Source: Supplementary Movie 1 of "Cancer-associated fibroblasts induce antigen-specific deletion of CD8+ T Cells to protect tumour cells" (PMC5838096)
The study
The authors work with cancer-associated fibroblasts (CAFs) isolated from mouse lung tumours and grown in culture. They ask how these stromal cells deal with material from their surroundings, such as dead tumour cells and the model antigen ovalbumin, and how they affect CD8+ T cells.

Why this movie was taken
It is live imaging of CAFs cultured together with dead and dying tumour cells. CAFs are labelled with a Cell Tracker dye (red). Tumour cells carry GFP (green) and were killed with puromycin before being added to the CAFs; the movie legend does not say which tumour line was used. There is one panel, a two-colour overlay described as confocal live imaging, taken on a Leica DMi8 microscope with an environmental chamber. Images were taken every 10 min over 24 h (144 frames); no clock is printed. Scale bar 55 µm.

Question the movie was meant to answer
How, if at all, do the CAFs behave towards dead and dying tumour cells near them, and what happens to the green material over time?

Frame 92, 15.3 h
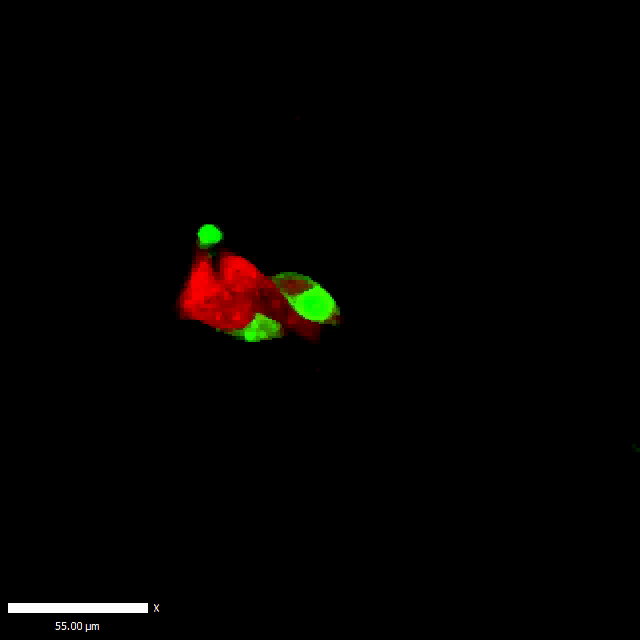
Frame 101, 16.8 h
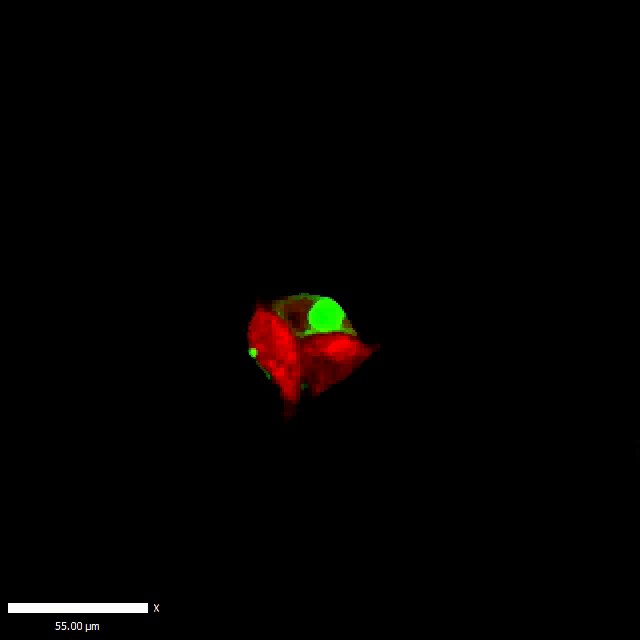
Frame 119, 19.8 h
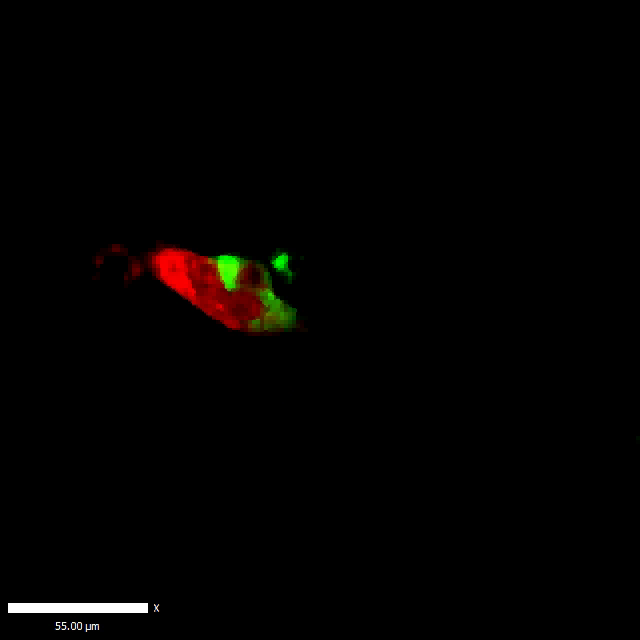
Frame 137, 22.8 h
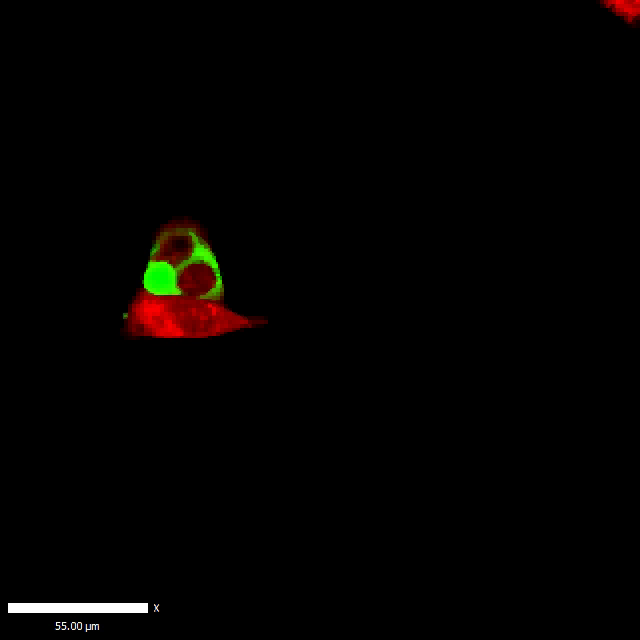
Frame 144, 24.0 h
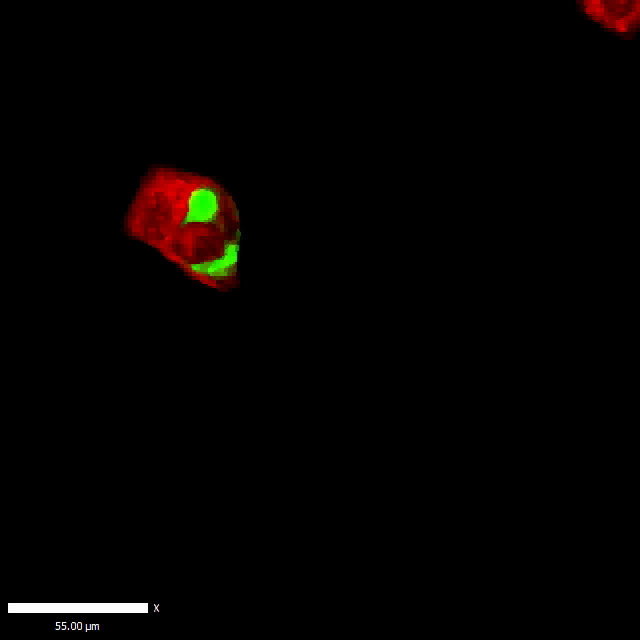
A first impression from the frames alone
Tumour GFP spreads around a CAF and the CAF's dye signal fades: reverse wrapping, fusion or overlap. Seen: from 19.3 h GFP strips border both sides of a rounded CAF. Its separate Cell Tracker body then fades, and by 22.8 h a smooth oval about 15 µm wide lies in a GFP-rimmed unit. This is opposite to a CAF cup closing on a corpse. Inference: the GFP cell may enclose or overlie the CAF, the cells may have fused, or a thin CAF may lie above or below. Established: in cell-in-cell events either partner can start the process.

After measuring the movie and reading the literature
Tumour cell borders a rounded fibroblast; wrapping unproven
In one event in one movie, a green, supposedly dying tumour cell comes to lie around most of a rounded red fibroblast in the image plane, but one side always stays open and the same picture arises when cells merely cross, so stacking or partial wrapping cannot be told apart and fusion is unlikely but not excluded.

The decisive tests come first: there is no z-stack, membrane label or nuclear label, so who lies inside whom cannot be determined here. The case is one event in one movie.

Two red fibroblasts (CAF1, CAF2) and one green tumour cell form a moving cluster. The green cell was meant to be dead or dying, but after a CAF touches it at about frame 44 it spreads and shows a GFP-poor nucleus beside a dense GFP sphere. It looks intact; viability was not tested.

The first reader's geometry is real. CAF2, earlier a separate cell of 402-479 um2 in section, rounds up against the green cell at frames 115-118. Green then borders it: 15 of 24 sectors at frame 118, 20 of 24 at frames 137-138.

Enclosure is not shown. A gap exists in 15 of 15 frames measured, and coverage falls to 12 of 24 by frame 144. An automated search for green around red bodies reaches 0.79 at frames 75-83, during plain crossings, against 0.88 at best later. Single-plane overlap can therefore produce nearly the same picture.

The dye does dim, but not steadily. Core red falls from 146 to 120 through blurred frames, returns to 161 at frame 126, falls to 78-88 at frames 136-143 and is 104 at frame 144, while CAF1 stays bright. Section and rounding are likely causes; real loss remains possible.

Fusion is disfavoured but less strongly than a first analysis suggested. That analysis masked out green pixels and was circular. Unmasked, the core is green-free in 16 of 18 frames; frames 136 and 138 show some green, perhaps from the rim. The green cell's own nucleus can also read near zero, so a CAF nucleus in shared cytoplasm could look alike. Against fusion are the red cap at frames 126-127, the crescent at frame 140 and no step rise of red in green cytoplasm, though it rises slightly at frames 142-144.

The best account is close apposition with partial overlap (about 55%), followed by incomplete engulfment by the tumour cell (18%), fusion (15%) and CAF around tumour cell (12%). Supplementary Movie 2 cannot test this.

The paper reports only CAFs taking up debris; Fig 1e already shows GFP flanking CAFs without comment. Tumour cells engulfing stromal cells (PMC10561721) and drug-treated tumour cells engulfing neighbours (PMC9632905) are published. What is left is one unproven example of a known kind, and a caution that the movie alone does not establish which cell is outside.

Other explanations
1. Incomplete engulfment of the CAF by the GFP cell, about 18%. For: 20/24 sectors at f137-138, rounding, socket shape kept while moving; the GFP cell spreads from about f60-70 and has a GFP-poor nucleus, so it seems intact. Against: gap in 15 of 15 frames, 12/24 by f144, earlier crossings similar.
2. Fusion, CAF nucleus in shared GFP cytoplasm, about 15%. For: at f130-138 the disc is nucleus-like in size and evenness; the GFP cell's own nucleus can also read near zero GFP (0.1 at f137), so the GFP-free core does not exclude fusion. Against: bright red cap within the outline at f126-127 and a crescent at f140; red in GFP cytoplasm does not step up (57-62 at f115-118, 47-65 at f119-140, 72-76 at f142-144). The small late rise is in fusion's favour.
3. CAF enclosing the GFP cell, the paper's direction, about 12%. For: dim red with little GFP outside the GFP rim at f136-138, and CAF1 curls round the GFP sphere at f140-144. Against: the GFP cell already had dim red ends at f63-70.
4. Pure bleaching or display artefact: rejected; CAF1 stays bright.

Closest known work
Nearest: PMC10561721 (opened at passages). GFP breast cancer cells engulf DsRed mesenchymal stem/stromal cells, giving multinucleated GFP+/DsRed+ hybrids. Same: tumour cell outside, stromal cell inside. Differs: viable human cells, 72 h, 3D renderings and sorting, double-positive hybrids. Left as new here: only a possible case with a lung CAF and a puromycin-treated tumour cell, unproven.
PMC9632905 (opened at passages): doxorubicin-treated MCF-7 cells overtop and engulf untreated MCF-7. Same: drug-treated tumour cell outside. Differs: tumour prey, completed internalization.
PMC8699393 (opened at passages): fibroblast contents pumped into osteosarcoma cells; relevant only to weak red in the GFP cell.
PMC8534218, PMC4631112, PMC8325834 (search openings only): cell-in-cell classification, tumour cannibalism, leukocyte engulfment.

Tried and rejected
First GFP-in-body measure rejected as circular (mask excluded GFP above 60) and replaced by unmasked cores, with 2 of 18 frames showing some green. Positive control for that test is weak (GFP-cell nucleus 0.1 at f137). CAF1 control at f144 missed the cell (red 0) and is discarded. Red gain in GFP cytoplasm: no step, small late rise. Red in the GFP cell was already rising before first contact at about f44 (low-GFP zone 0 at f1, 33-36 at f37-43), though f1 may have a different exposure, so red there is not evidence of fusion. Ring uniqueness: earlier crossings reach 0.79. Eight literature searches: no CAF wrapped by a puromycin-treated tumour cell found.

